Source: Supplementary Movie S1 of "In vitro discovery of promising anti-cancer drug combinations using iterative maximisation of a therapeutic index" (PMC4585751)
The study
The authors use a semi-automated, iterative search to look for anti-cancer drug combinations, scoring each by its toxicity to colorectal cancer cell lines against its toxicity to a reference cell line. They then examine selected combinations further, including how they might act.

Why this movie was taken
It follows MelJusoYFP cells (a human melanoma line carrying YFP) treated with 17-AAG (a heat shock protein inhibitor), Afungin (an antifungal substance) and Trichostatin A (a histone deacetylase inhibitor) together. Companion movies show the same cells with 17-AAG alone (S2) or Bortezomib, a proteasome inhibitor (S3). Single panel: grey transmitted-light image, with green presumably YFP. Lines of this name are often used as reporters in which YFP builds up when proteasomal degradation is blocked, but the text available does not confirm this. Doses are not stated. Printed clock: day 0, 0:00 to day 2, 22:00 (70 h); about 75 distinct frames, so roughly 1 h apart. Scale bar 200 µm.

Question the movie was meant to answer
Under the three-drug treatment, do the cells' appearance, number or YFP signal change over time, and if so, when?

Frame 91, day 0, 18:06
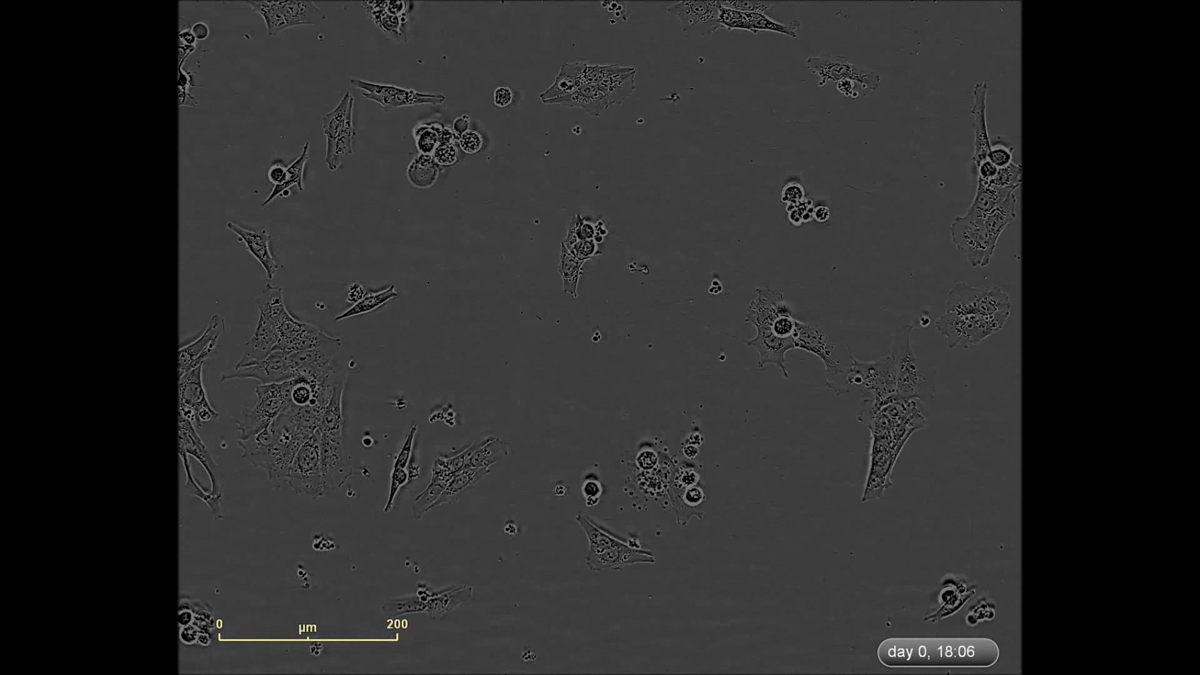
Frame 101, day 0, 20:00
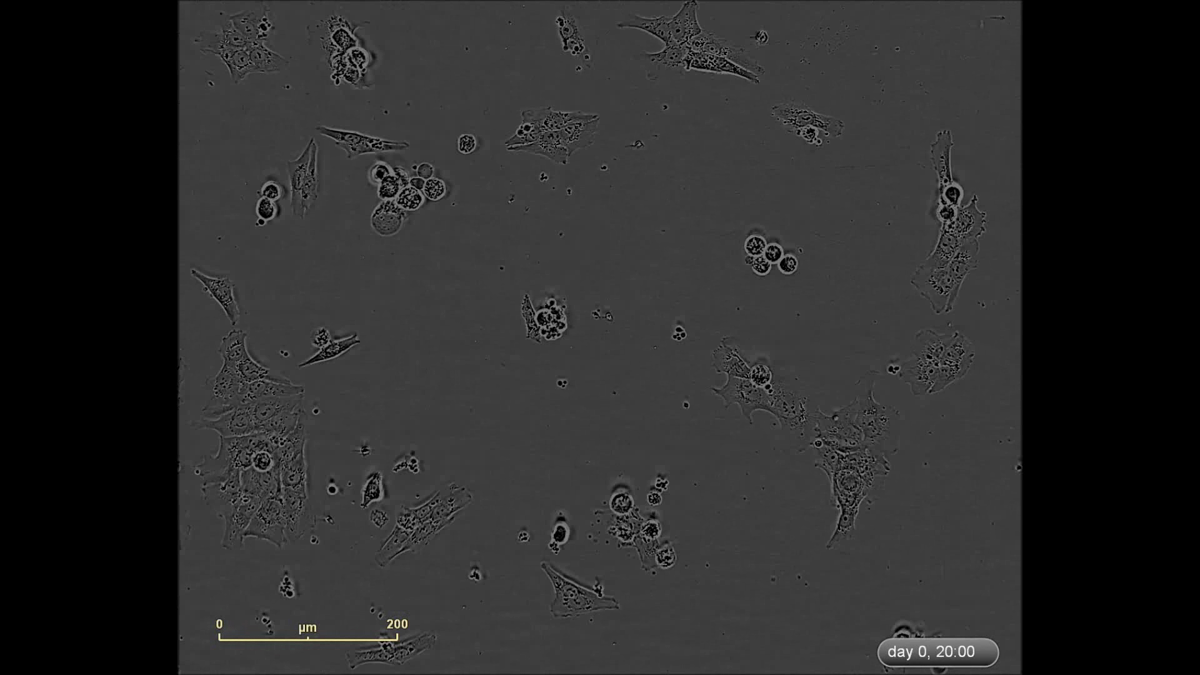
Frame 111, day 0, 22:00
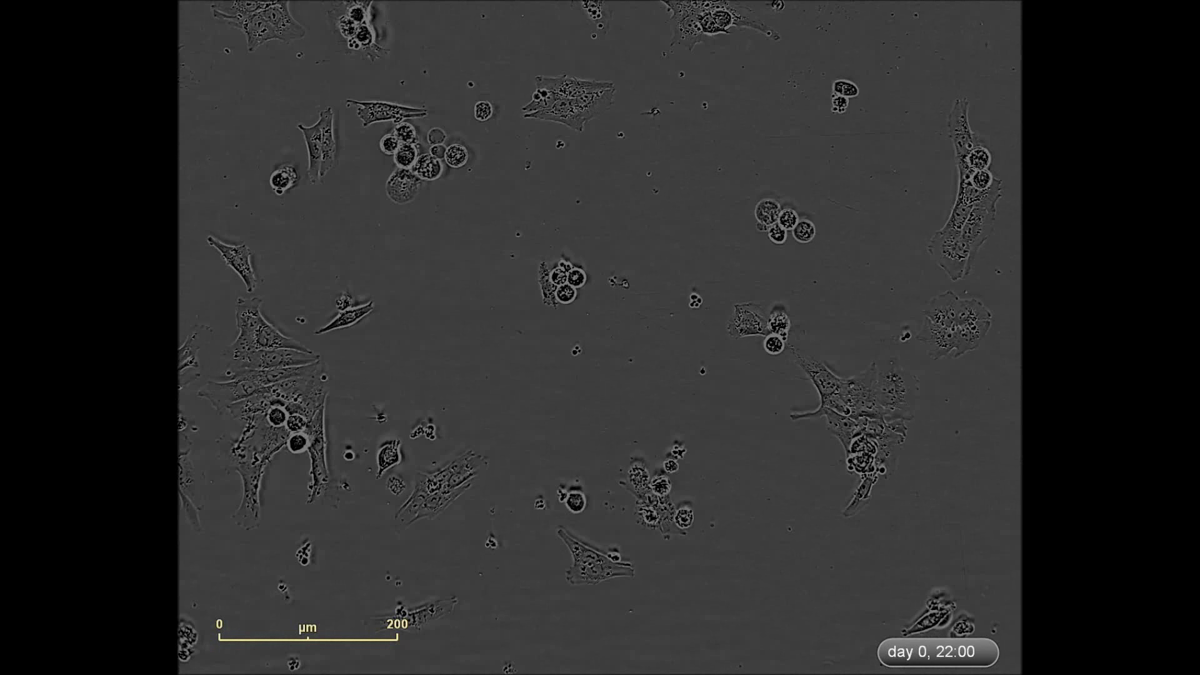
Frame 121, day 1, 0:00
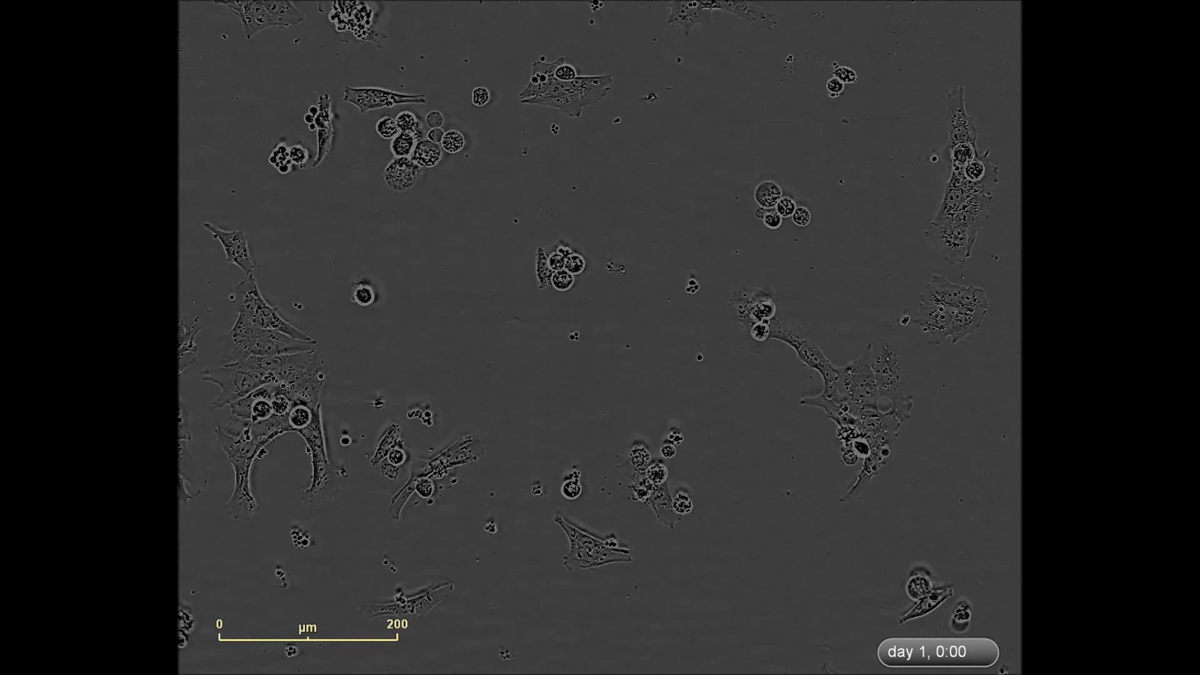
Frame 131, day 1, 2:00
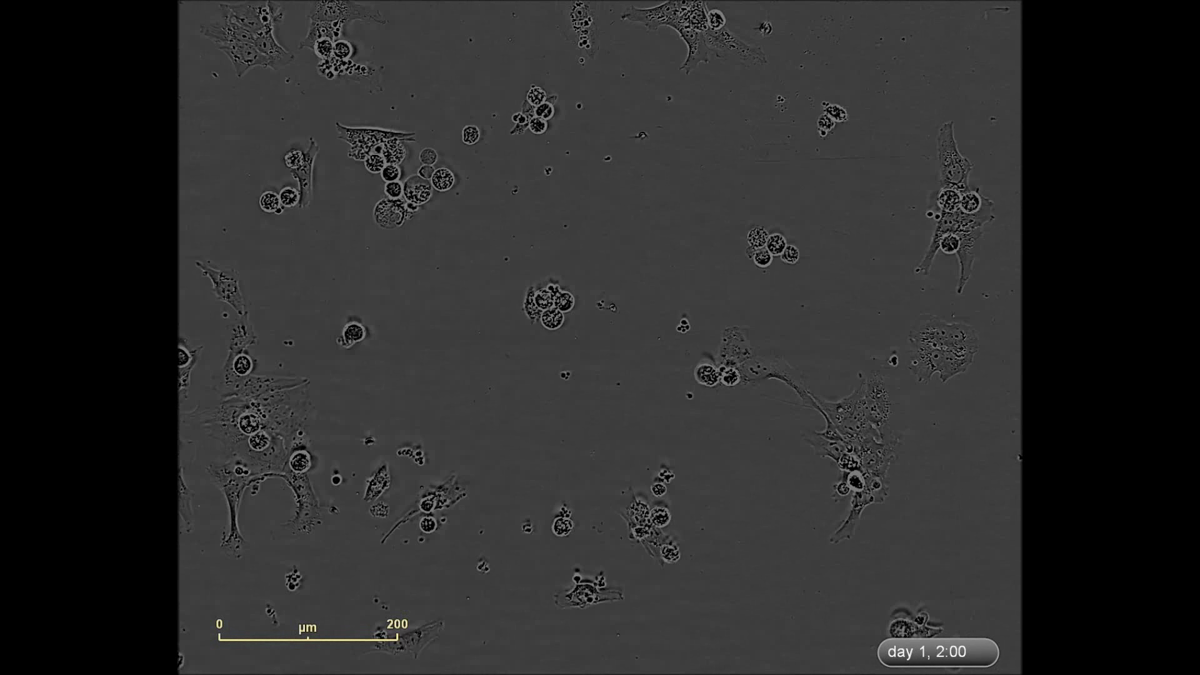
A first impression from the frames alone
A granular, apparently dead mass keeps bristling for many hours, then becomes a broad flat cell. Frames: the cluster looks like granular spheres ringed by fragments at 18-20 h. Through day 1 it alternates between compact outlines and a spiky outline with many short projections (marked at day 1, 8:00-12:00), puts out tapered tips by 22:00, and is broad and flat on day 2. Inference: at least one live cell kept probing adhesion under or among corpses, so bright-field granularity overcounts death. Reversal of early apoptosis is possible, but a hidden survivor is simpler.

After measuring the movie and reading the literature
A living cell hides among its dead neighbours
One clump of melanoma cells that looked dead under a three-drug treatment very probably held a living cell all along: its thin edge is visible for hours among the dead spheres, the clump keeps changing shape while most dead clumps sit still, and by day 2 it has become a flat cell with dead-looking bodies on or in it.

What cannot be tested comes first: these movies have no viability, nuclear or caspase label, one focal plane and 2-h spacing, so neither apoptosis reversal nor engulfment can be decided.

The clump itself does what the first reader described. After registration it is granular spheres with fragments at 18-20 h, a spiky mass at 32-36 h, compact at 42-44 h, tapered at 46-48 h, and a broad flat cell to 70 h. Successive images correlate at a median of 0.23, against 0.32 for a plainly live cell and 0.86-0.95 for four isolated corpse clumps. Changing the box size does not alter this. The score shows shape change, not life: corpse masses that moved gave 0.42-0.61, and a live-looking cell in S2 gave 0.79.

The still frames hid that the clump was never wholly dead-looking. A thin flat sheet lies among the spheres from 8 to 30 h; its edge is lost only from about 34 to 46 h. No flat cell was seen nearby. One continuous survivor is the simplest account, at 0.85. It is probably not the YFP-bright cell (inference).

How common is this? In an automatic census at 36 h, 8 of 15 objects in S1 look by eye like granular masses without an obvious flat cell. One of the 8, this clump, became flat; six stayed granular to 68 h; one was lost. In the centre clump, a flat cell visible beside corpses at 20-24 h did not re-emerge. So the claim that granularity overcounts death rests on one case and is untested as a rate.

The full sequence was not found in either companion movie. Under 17-AAG alone, one corpse-laden cell stays visible throughout and spreads, and another cluster puts out late thin processes: partial likenesses. Under Bortezomib, 23 of 23 objects are static and no flat cell is seen in the later images.

One sphere beside the cell at 48 h is no longer free by 60 h, when a round granular body lies within the outline. It may be inside or on top; on another cell a sphere is seen outside from 44 to 68 h.

The paper uses the movies only for the lack of YFP, and Figures 1-4 do not show these cells. The nearest paper opened, PMC10453162, reports dead-cell uptake by 12 melanoma lines; PMC11799124 reports recovery of apoptotic-looking melanoma cells. What is left as new is a single instance. It is a real but ordinary event.

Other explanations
1. Apoptosis reversal by one of the spheres (about 0.1). For: granular mass precedes the flat cell; recovery is reported for melanoma. Against: a flat sheet was already present, and 0 of 6 other granular masses followed to 68 h re-spread. No caspase marker, so not excluded.
2. A flat cell moved in from outside (about 0.03). Against: none nearby in the 2-h images. A fast arrival between images cannot be fully excluded.
3. Static debris, focus or drift (about 0.02). Against: registered, box-size-checked correlation 0.24 against 0.89-0.94, and the change from spikes to spindle to flat sheet.
4. The survivor swallows corpses (compatible with the main explanation; about 0.25 for true uptake). For, 1 sphere: free beside the cell at 48 h, no free counterpart by 60 h, when a round granular body lies within the outline. Against: one focal plane; in another S1 cell an attached sphere is seen outside the cell repeatedly from 44 to 68 h.

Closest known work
Nearest, opened in passages: PMC10453162. All 12 primary melanoma lines tested took up dead cells of their own kind. Same: living melanoma cells closely associated with dead ones. Differs: heat-killed, stained cells at fixed time points; no drug and no time-lapse of a survivor. It cites Lugini et al. on UVB-apoptotic cells (not opened).
PMC11799124, opened in passages: seemingly apoptotic, detached melanoma cells with CD24 are reported to recover. Same: dead-looking melanoma cells are not all dead. Differs: mouse lines, sorted suspension cells.
Abstract openings only: PMC6695441, PMC7864402 (uptake of dead cells by ordinary cells); PMC5310529, PMC9942801 (recovery from apoptosis, survival after caspase activation).
Left as new: only the single instance under this drug mixture, a corpse-covered cell contracting and re-spreading over about two days. No new mechanism.

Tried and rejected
Automated sheet-area measure: blank background up to 136 µm² and one corpse clump up to 419 µm², overlapping this clump (132-709 µm²), so not used. Outline area and solidity are affected by attached spheres. Correlation as a test of life was rejected after the census: moving corpse masses gave 0.42-0.61 and a live-looking S2 cell 0.79; it is kept only as evidence of shape change. S2 census not classified because the field is crowded and some boxes touch the padded edge. Earlier description of S2 cluster A as a repeat was withdrawn, since its flat cell stays visible. Engulfment could not be decided from one focal plane.

